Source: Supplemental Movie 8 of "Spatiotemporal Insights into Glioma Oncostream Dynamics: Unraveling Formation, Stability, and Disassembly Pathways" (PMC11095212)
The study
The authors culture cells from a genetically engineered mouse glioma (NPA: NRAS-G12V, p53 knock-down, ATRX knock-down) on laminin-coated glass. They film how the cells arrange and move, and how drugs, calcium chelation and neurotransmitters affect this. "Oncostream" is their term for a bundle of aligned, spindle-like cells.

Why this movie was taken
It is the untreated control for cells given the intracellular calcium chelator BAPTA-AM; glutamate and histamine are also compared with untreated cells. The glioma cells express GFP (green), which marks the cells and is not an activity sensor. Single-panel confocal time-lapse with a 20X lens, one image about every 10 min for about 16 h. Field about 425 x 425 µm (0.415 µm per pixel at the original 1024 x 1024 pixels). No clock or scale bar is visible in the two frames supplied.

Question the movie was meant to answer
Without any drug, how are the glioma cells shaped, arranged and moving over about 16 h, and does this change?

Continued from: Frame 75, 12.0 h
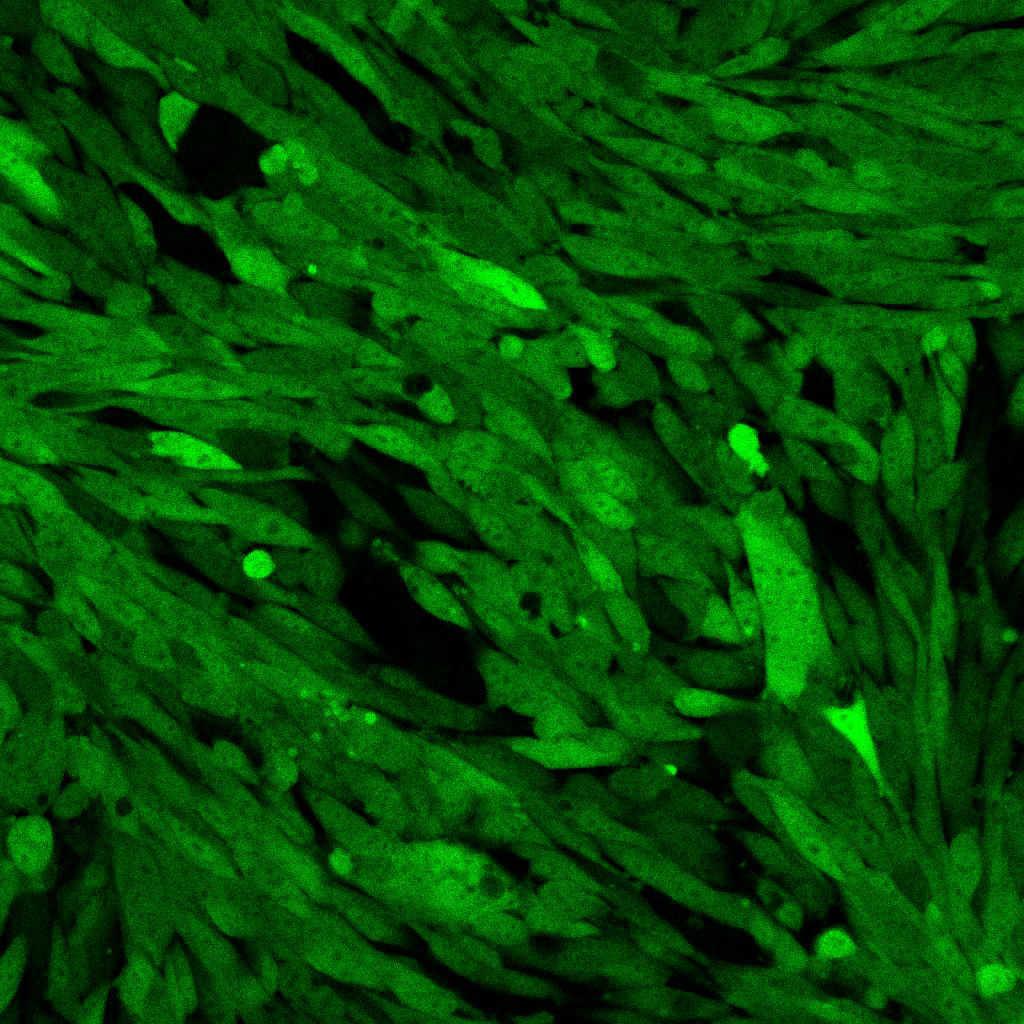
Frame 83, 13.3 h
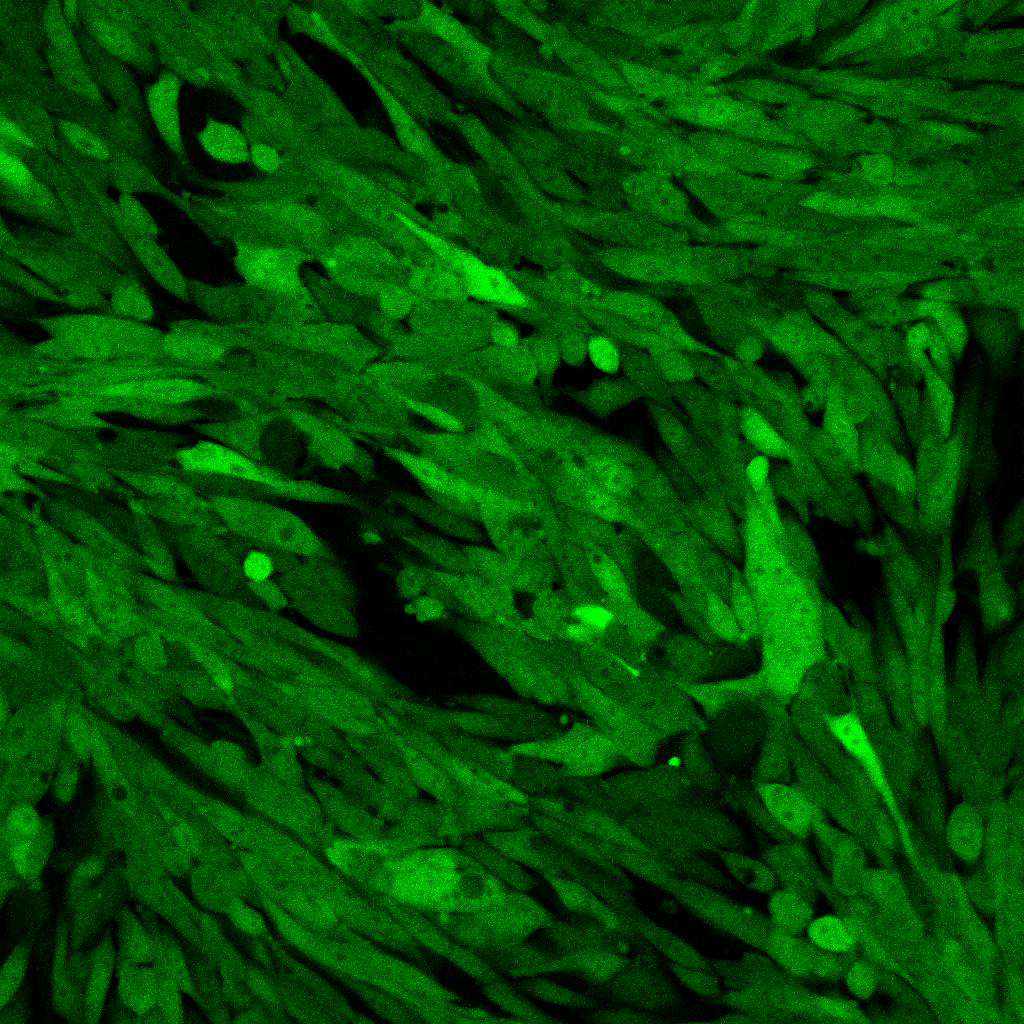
The bundles keep their axes while many cells move from rounding to elongation. The shedding sphere above the large bright cell separates by 12.6 h into a larger angular body and a smaller one of about 12 by 8 µm. By 13.3 h the larger is a slim spindle, so it has regripped laminin, while the smaller sits at the large cell's tip. A shed cell fragment or an unequal division could give this pair.

The wedge at lower right slims and lengthens from about 40 to 65 µm, and a bright spindle in the oblique bundle draws out a long, thin rear or leading process. Both lie along their neighbours' axes, supporting guided protrusion.

Death also continues. In the upper-right rows a knobby body appears at 12.4 h, condenses brightly within ten minutes and dwindles to a bead by 13.1 h, as in apoptosis.

At the upper-left gap, a knobby cluster smooths into an oval by 12.4 h, becomes two-lobed, then lies as two unequal bodies, the larger moving into free space. A bleb, an overlapping neighbour or an unequal division could explain this. In the lower gap, a cell rounds by 12.6 h and then becomes knobby, its fate open. A bright central body grows from a bead within about 20 minutes, too fast for new GFP, so it probably entered the focal plane.

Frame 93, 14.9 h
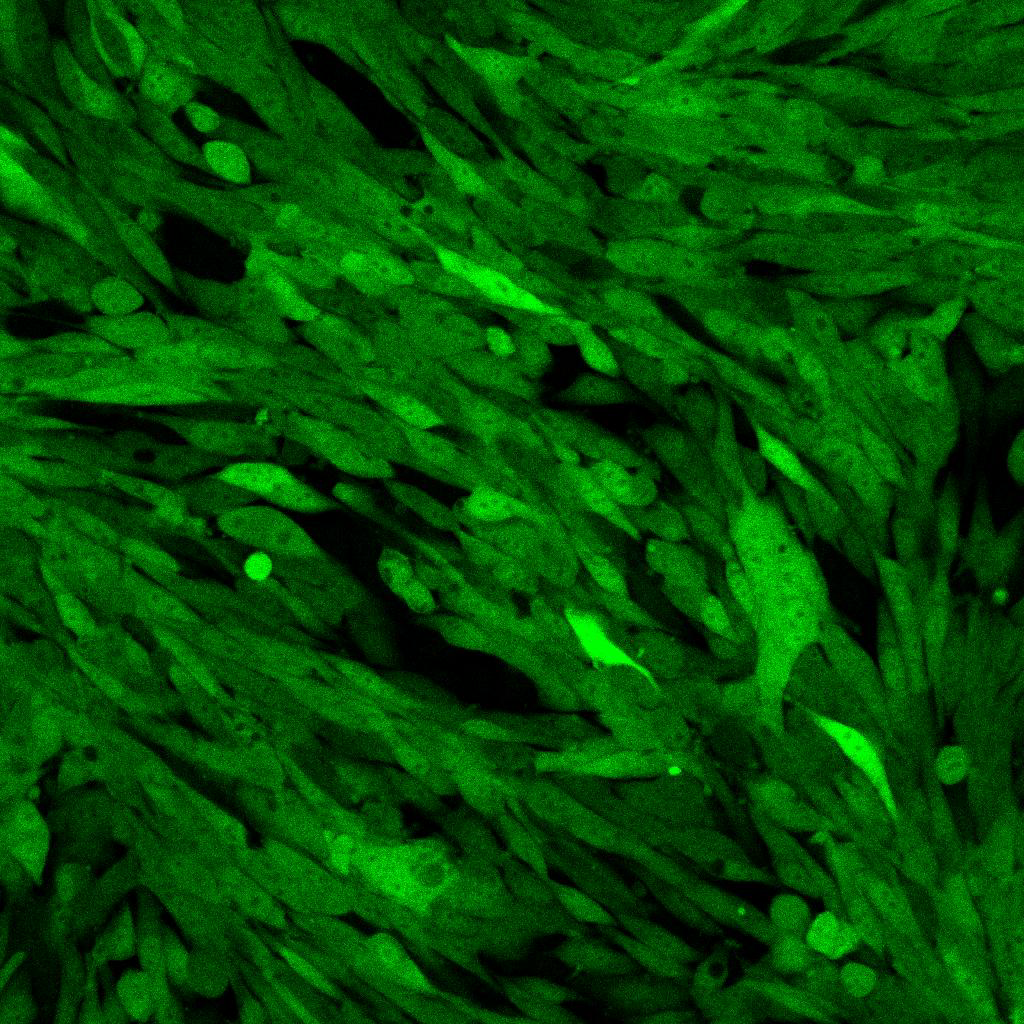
The bundles keep their axes while several compact cells regain polarity. The bright central body is a living cell: it stays round with a thin tail until about 14.1 h, then stretches into a spindle about 45 µm long, probably by rebuilding laminin adhesions. In the oblique bundle, the bright spindle shortens its long process while its opposite end advances roughly 15 µm, so that process was probably its rear. The lower-right wedge tapers its blunt end and shortens its tail, becoming pointed at both ends.

Bordering cells spread over most of the upper-left gap, while the two bodies there become separate ovals; their kinship remains unknown. A dark disc above the left bright spindle closes gradually, so it could be a pocket or a dim cell.

The lower-gap cluster becomes a two-lobed body, its fate open. Below the large bright cell, an oval gives way to beads around 14.1 h that then disappear, as in apoptosis. The sphere left of the central gap remains round. A right-side oval rounds up with internal dark structure, but mitosis is unproven.

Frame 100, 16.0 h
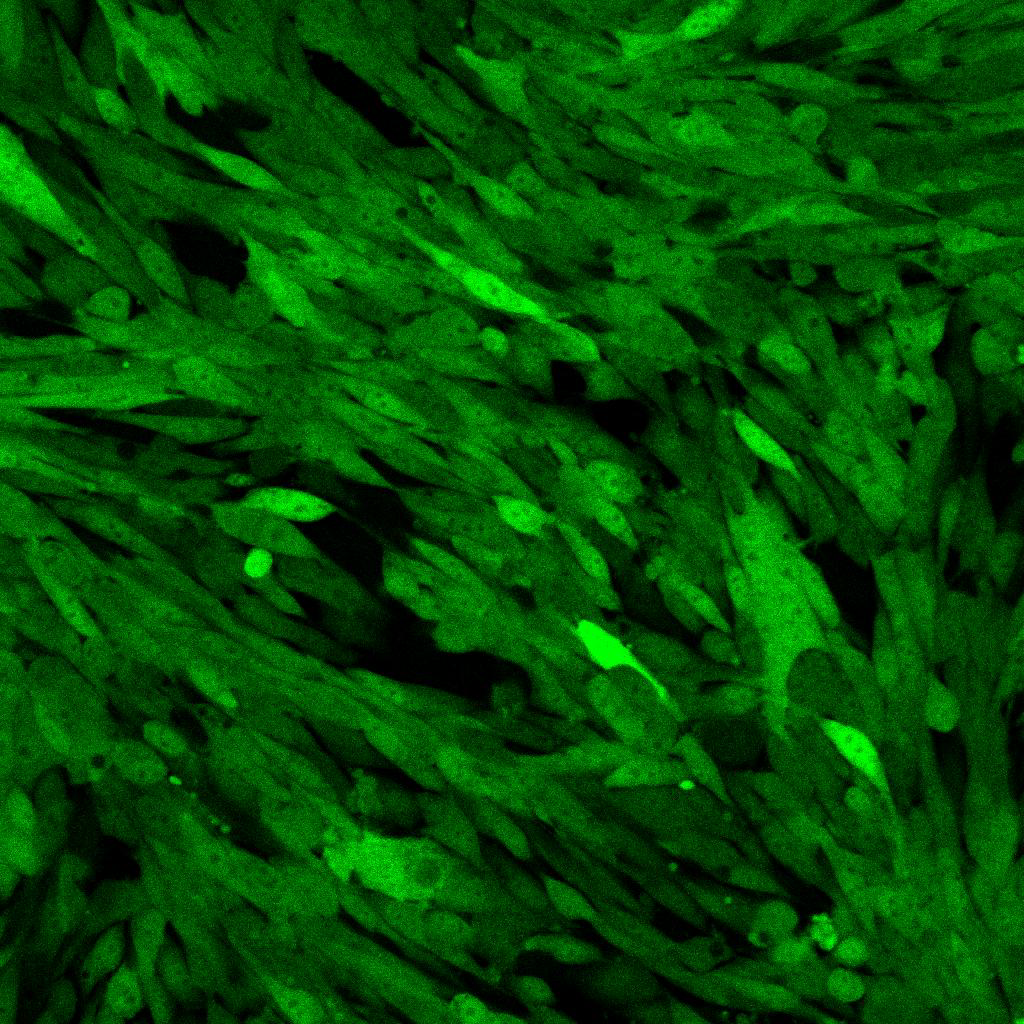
The bundles end the film on much the same axes they have held, while single cells still gain and lose adhesion. The larger upper-left oval tapers steadily from about 20 to 45 µm, lying along its neighbours, probably by regripping laminin. The two-lobed body in the lower gap gives way by 15.5 h to a broad cell with scalloped margins, so it probably respread, though a neighbour covering it is possible. The right-side round cell becomes a teardrop without visibly dividing, weakening mitosis.

Near the lower edge, a compact, very bright body appears at 15.2 h, breaks into beads within ten minutes and is nearly gone by 15.8 h, as in apoptosis. One compact lower-right cell turns knobby only in the last 20 minutes; earlier recoveries from blebbing leave its fate open. Cells pull back slightly from the upper-left gap, but it stays less than half its size at 12.4 h, so most of its closure lasts. A dim disc indents the large bright cell, probably a weakly fluorescent neighbour.

Over 16 h, untreated cells show stable local alignment sustained despite continual crawling, rounding, respreading, occasional division and death, the baseline for calcium chelation.

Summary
These GFP-marked mouse glioma cells form a crowded sheet on laminin. Elongated cells pack into oncostream-like bundles, where crowding probably guides protrusion and crawling along a shared axis. At 0 h, spindles already lay in locally aligned bundles of differing orientation, with rounder cells around central gaps. By 1.5–2.1 h, cells bordering the gaps had rounded and the gaps had widened, while spindles slid both ways along bundles.

Many cells regained spindle shape at 2.9–5.8 h, probably by rebuilding adhesions. Two cells most likely divided: one rounded and gave two equal daughters at 2.7 h that aligned by 3.6 h; another split within a bundle at 7.9–8.2 h. Repeated condensations and bead-like fragmentations through the film suggest apoptosis. Rounding and respreading continued to 16 h.

Most bundle axes persisted: the typical local axis at 16 h lay within about 12° of its start. The exceptions were near the lower-left edge, where steep cells turned about 20–40° into oblique rows, and at the right edge below the near-horizontal rows. Local alignment rose by about a quarter, mostly in the first five hours and across much of the field.

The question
Untreated cells were mostly spindles, aligned locally but not along one axis everywhere. After the stage drift of the first 40 minutes ended, local motion averaged about 9 µm/h along the cell axis and 4 µm/h across it, with field-wide flow below 1 µm/h; the same bundle could carry cells both ways. Individual cells rounded, blebbed and respread throughout. The central gap grew from about 2,200 to 3,200 µm² by 10.8 h and then shrank part-way, never closing. So organization is kept, and somewhat improved, while its members keep changing.

The speeds are averages over patches of sheet, and crowding and 10-minute sampling limit tracking of single cells. Calcium's role needs the BAPTA-AM movie. There the same alignment measure falls to about a third, but its fluorescence also halves, which could lower the measure by itself.

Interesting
1. Rounding and blebbing have several outcomes. The blebbing cell near the central gap became a spindle by 4.5 h, a fragment-shedding sphere respread by 13.3 h, two rounded cells divided, and others fragmented. In other cells, partial loss of adhesion is enough to drive rounding outside mitosis [PMC10165398], and oncogenic Ras alters respreading after division [PMC7614879]. I am fairly sure of the first recovery and the 2.7 h division, less of the sphere, which also left a small separate body. A caspase reporter with chromatin and paxillin labels would separate these fates.

2. Bundles keep order without a common direction. Neighbours sliding oppositely at 2.1–2.9 h, and motion biased along the axis without net flow, suggest head–tail-symmetric (nematic) alignment by crowding. Tumour slices and intravital imaging of such gliomas show similar two-way "streams", at about 5–10 µm/h in vivo [PMC9232499]. I am moderately sure. Nuclear tracking across cell densities would test it.

3. Bright cells curve around dim discs: a crescent at 9.1 h, and the indented large cell at 16 h. This could be overlap, squeezing or early cell-in-cell engulfment. I am unsure, since a single plane cannot show enclosure. Z-stacks with mixed membrane labels, plus ROCK inhibition if enclosure is found, would help.

